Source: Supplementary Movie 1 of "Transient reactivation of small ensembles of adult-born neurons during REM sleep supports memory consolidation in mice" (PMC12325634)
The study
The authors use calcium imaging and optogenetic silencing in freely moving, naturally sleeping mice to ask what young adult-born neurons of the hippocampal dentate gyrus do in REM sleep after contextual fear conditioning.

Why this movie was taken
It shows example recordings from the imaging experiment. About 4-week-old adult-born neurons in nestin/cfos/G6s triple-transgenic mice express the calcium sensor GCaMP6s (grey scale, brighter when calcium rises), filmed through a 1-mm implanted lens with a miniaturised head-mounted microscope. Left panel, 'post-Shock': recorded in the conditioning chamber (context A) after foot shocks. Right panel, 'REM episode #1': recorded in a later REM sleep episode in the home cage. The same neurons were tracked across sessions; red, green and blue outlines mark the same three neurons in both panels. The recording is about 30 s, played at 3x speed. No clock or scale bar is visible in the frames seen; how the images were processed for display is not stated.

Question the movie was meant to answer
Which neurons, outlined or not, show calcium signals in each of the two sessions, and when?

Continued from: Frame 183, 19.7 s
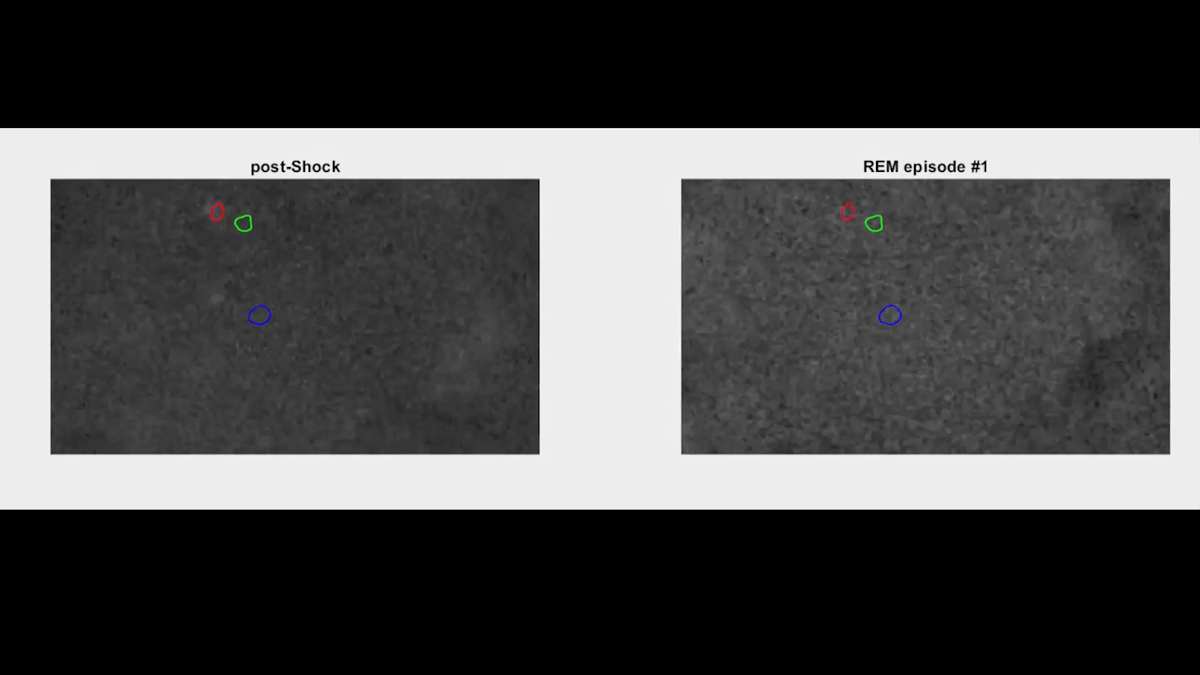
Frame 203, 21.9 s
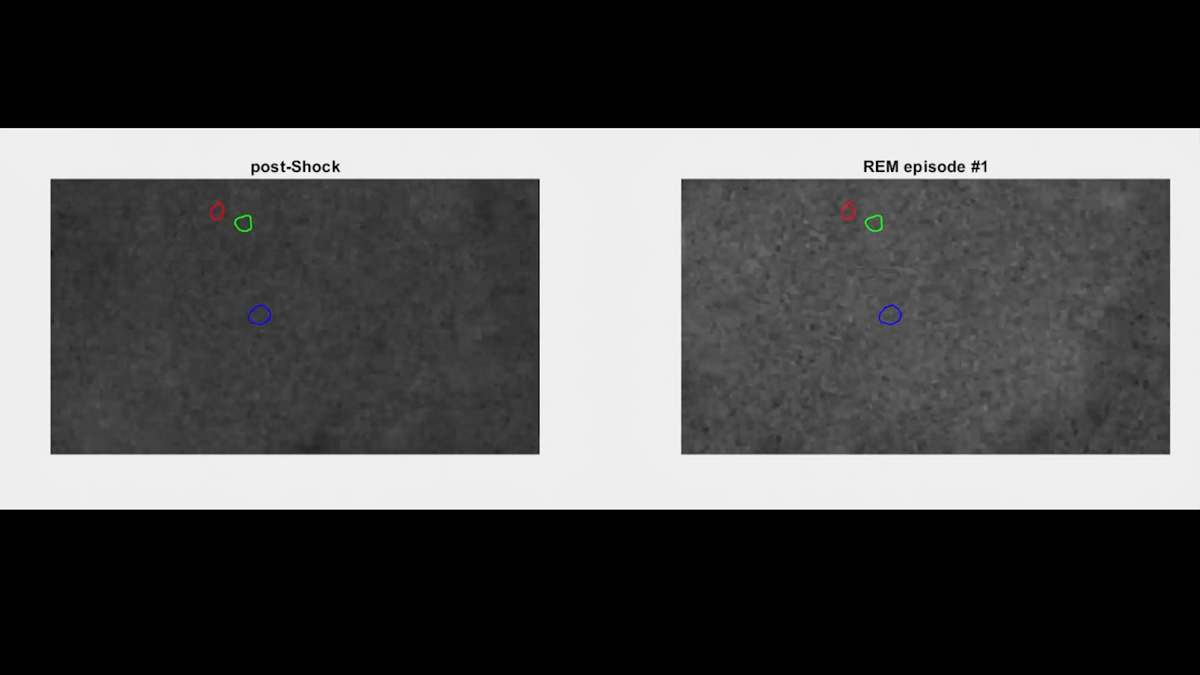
The adult-born neurons stay silent in both states: no soma brightens above background inside or outside the outlines. After shock, the last traces beside the red outline and near the blue-outlined neuron disappear early in the interval and do not return, so calcium there has fallen below detection and those cells have not visibly burst again. If the labels give playback time, this pause lasts more than six real seconds, which is striking after the run of post-shock transients. It fits the sparse firing known for the dentate gyrus, where strong inhibition probably leaves even excitable young neurons quiet until enough entorhinal input arrives. GCaMP6s could still miss isolated spikes, so this silence means no detectable bursts rather than no firing at all.

In REM, only broad background brightness shifts, without soma shape or a transient's time course, so it probably reflects out-of-focus signal or display processing rather than granule neuron activity.

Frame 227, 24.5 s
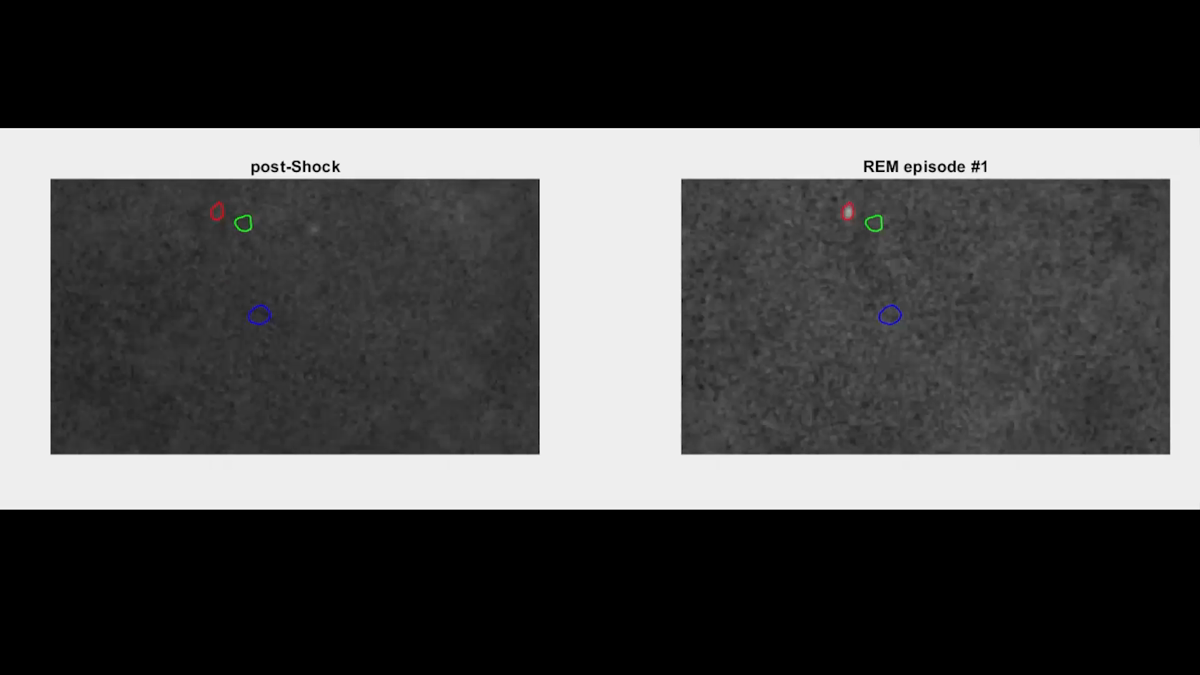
In REM, the red-outlined neuron fires for the first time in this clip, almost certainly in a strong burst. Its soma jumps from background to an intense signal filling the outline between neighbouring frames, stays bright, then fades to a weak glow. The brief plateau may be continued firing or display saturation hiding early decay. No brighter neighbour is present, so spill-over cannot explain it. Because this cell also fired after shock, the overlap that was missing is now seen: two of the three tracked neurons are active in both states, while the blue-outlined one is still silent in REM. That fits reactivation of experience-active cells, though generally excitable neurons would give the same overlap.

After shock, the pause ends with two weak, staggered transients in unoutlined cells: one beyond the red outline, then one beyond the green outline, probably the cell that fired there earlier. Both soon fade, suggesting only a few spikes, and the outlined neurons stay quiet there.

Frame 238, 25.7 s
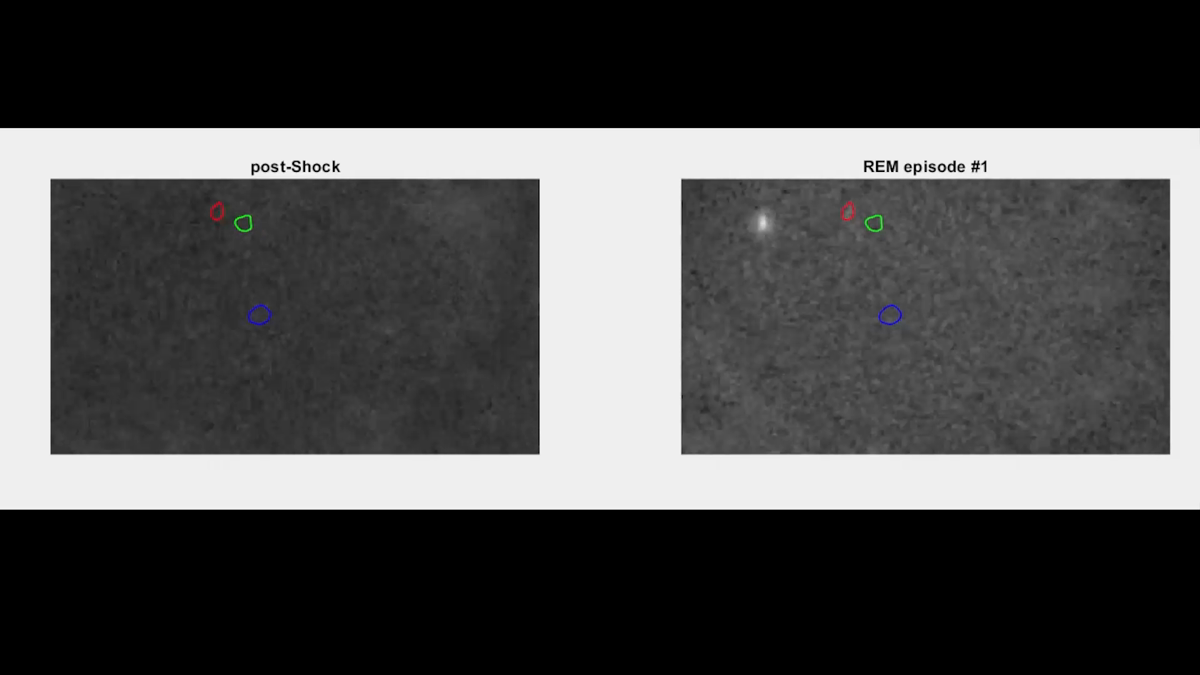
In REM, a second adult-born neuron bursts while the red-outlined one is still recovering. An unoutlined cell on the far side of the red outline from the green one jumps from background to an intense peak between neighbouring frames, then dims only modestly. This fits a strong burst followed by slow GCaMP6s decay. It lies about two soma widths farther out than the unoutlined cell that re-fired early in the REM clip, so it is a different neuron, showing for the first time here. The halo around its soma is probably scattered or out-of-focus fluorescence, not recruited neighbours.

The red-outlined neuron fades through the new burst with no visible re-firing, as expected while calcium is cleared. The two cells' staggered onsets could reflect sequential entorhinal drive or independent firing; one pairing cannot tell these apart. The green- and blue-outlined neurons stay quiet.

After shock, the weak signal beyond the green outline disappears and no cell replaces it.

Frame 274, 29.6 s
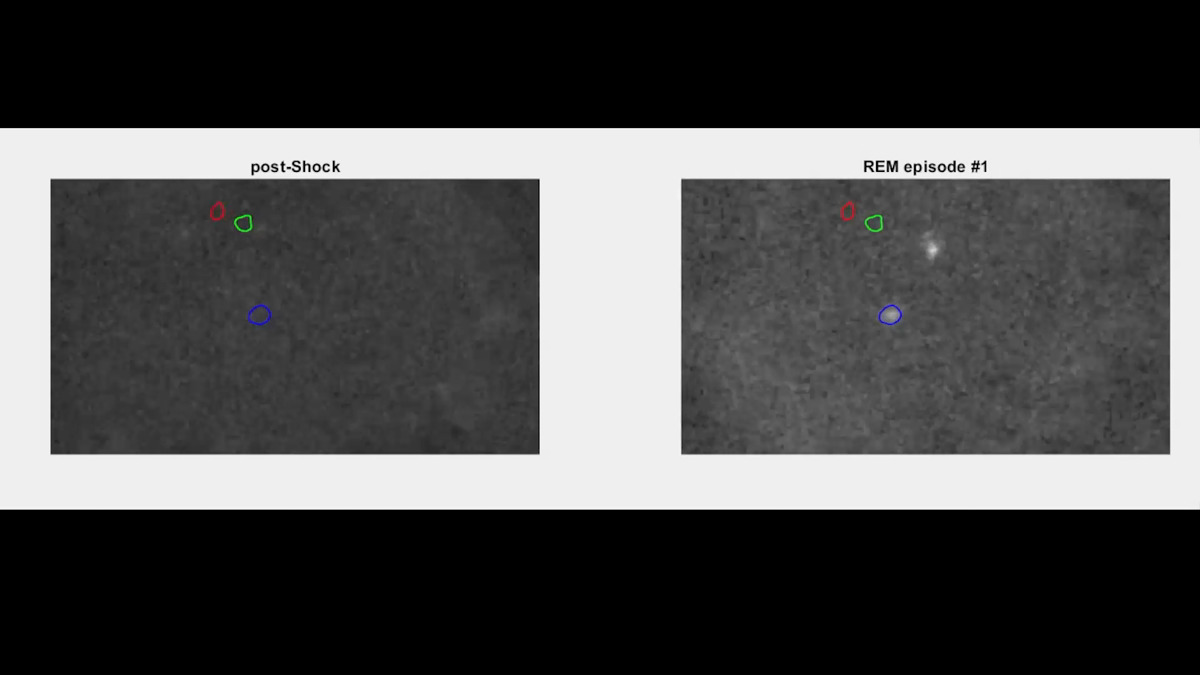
In REM, the blue-outlined neuron fires for the first time in this clip. Its soma rises from background to a bright signal filling the outline between neighbouring frames, then dims clearly by the end. All three tracked neurons have now been active in both states, which fits reactivation of cells engaged by the experience. However, these are chosen examples, and generally excitable neurons could give the same overlap.

An unoutlined cell beyond the green outline brightens in the same step and stays brighter as the blue-outlined neuron fades, suggesting a stronger or longer burst. It does not coincide with the post-shock cell beyond the green outline, so it is probably a different neuron. The two somata are well separated, so spill-over is unlikely; shared entorhinal drive during REM theta could recruit both, but one coincidence cannot show it. Its irregular outline may include proximal dendrite or an overlapping cell. The earlier burster beyond the red outline decays to background without visibly re-firing.

After shock, two unoutlined cells give weak, brief transients in quick succession, probably a few spikes each: first the cell beyond the red outline that was weakly active after the pause, then one just outside the green outline, which stays dark inside. The outlined neurons stay quiet.

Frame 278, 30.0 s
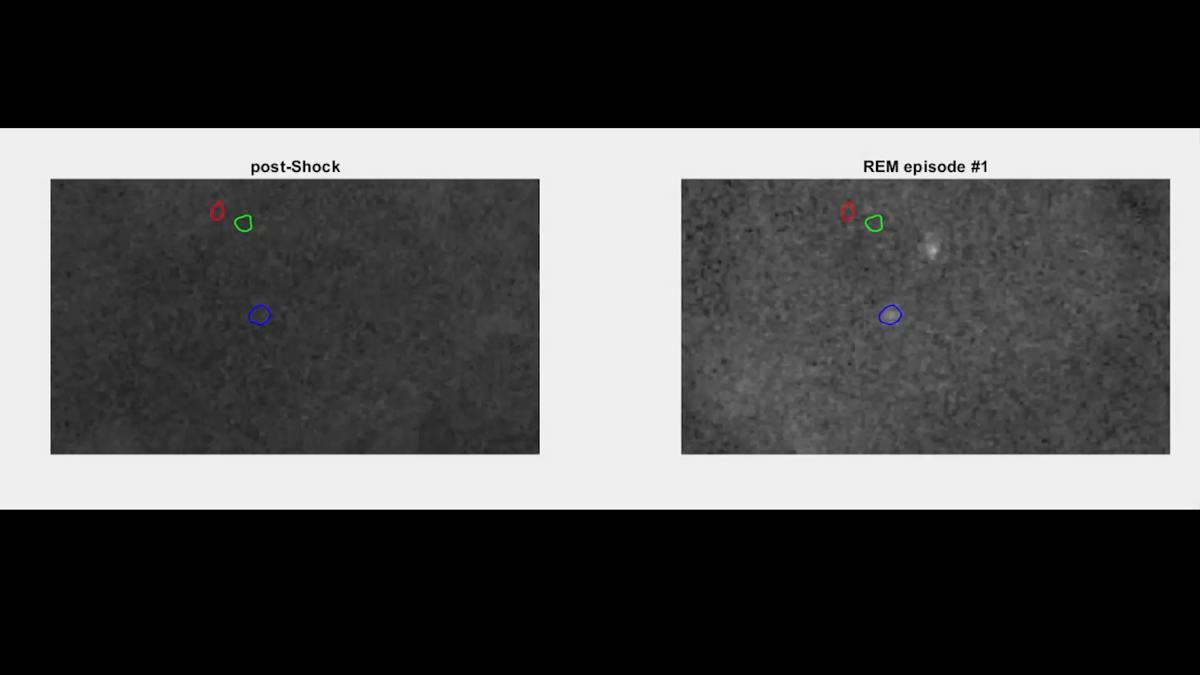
In REM, the two adult-born neurons that had just burst are now clearing calcium, with no sign of renewed firing. The blue-outlined neuron fades to a weak glow, while the unoutlined cell beyond the green outline dims too but remains the clearest signal, in line with its having had the stronger or longer burst. If the labels give playback time, little more than one real second has passed, so leftover signal is expected from slow GCaMP6s decay. The red- and green-outlined neurons stay quiet.

After shock, no soma starts a new transient; only a faint trace beside the green outline remains from the last one. The slight broad darkening there lacks cell shape and is probably background fluctuation.

The clip ends with each tracked neuron having been active in both states. This shows shared participation; three neurons with so few transients cannot show whether a firing order is replayed. Whether this overlap exceeds chance needs the whole recorded population and a pre-shock baseline.

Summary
Adult-born dentate granule neurons, about four weeks old, fire sparsely in separate bursts. Spiking admits calcium, and slow GCaMP6s decay makes each burst outlast its firing. After shock, activity passes among many cells, several of which fire repeatedly. The green-outlined neuron shows one weak transient (3.8 s). The red-outlined one fires weakly at 4.8 s, more clearly at 10.8 and 13.2 s, and weakly again at 17.4 s. The blue-outlined one fires at 13.9 s and again at 15.2 s. Detectable activity then falls away, leaving a pause from about 20 s until weak transients in unoutlined cells from 22.6 s.

In REM, the green-outlined neuron starts with high calcium and fires again at 6.6 s. After a mostly quiet stretch, the red-outlined neuron bursts at 22.6 s and the blue-outlined one at 28.7 s. Theta-linked entorhinal drive and inhibition probably shape this sparseness, but neither is measured here. Silence means no detectable calcium, not no spikes.

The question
The movie answers this clearly for the three outlined neurons: all show signals in both sessions, at the times above. The post-shock signals of the green- and red-outlined neurons are weaker than their REM signals look, but display scaling prevents a direct comparison. The red-outlined neuron's signals are its own, because they form a separate peak inside the outline and are absent at 8.6 s, when its neighbour is just as bright.

Unoutlined cells also fire in each session. After shock, more than a dozen sources light up, mostly clustered around the three outlines: three distinct cells beside the red one, others beside the green and blue ones, and one beyond the green that fires repeatedly from the start and again at 22.6–24.5 s. In REM, six do: one on the red side (0.0 and 2.4 s), one between green and blue and one far away (both at 0.0 s), one at the field edge (16.7 s), one farther out beyond red (25.1 s) and one beyond green (28.7 s). Five of these six have no detectable post-shock signal at their positions; the sixth lies half a soma from a weak post-shock cell and is probably a neighbour. Three chosen cells without a pre-shock baseline cannot show that overlap exceeds chance or depends on learning.

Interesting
Separated somata sometimes start together: after shock, red with the cell near blue (10.8 s); blue, the source against red and a cell beside green (15.1–15.2 s); and in REM, blue with an unoutlined cell (28.7 s). Shared entorhinal input or brief disinhibition could explain this. Coincidence is fairly certain, the cause is not; test with pairwise correlations, theta recording and entorhinal silencing.

Outside the three tracked cells, the two sessions engage almost separate sets of neurons in this clip. REM may therefore recruit a small shared group plus REM-preferring cells, or 30 s may simply be too short to catch the rest. Confidence is moderate; track all cells through waking, non-REM and REM sleep.

The three tracked neurons first appear in the same order in both sessions: green, red, blue. It could hint at a sequence, but three cells match by chance one time in six, red and blue fire repeatedly after shock, and green was already active when the REM clip began. Confidence is low; test order across all tracked cells against shuffled data and pre-shock sleep.

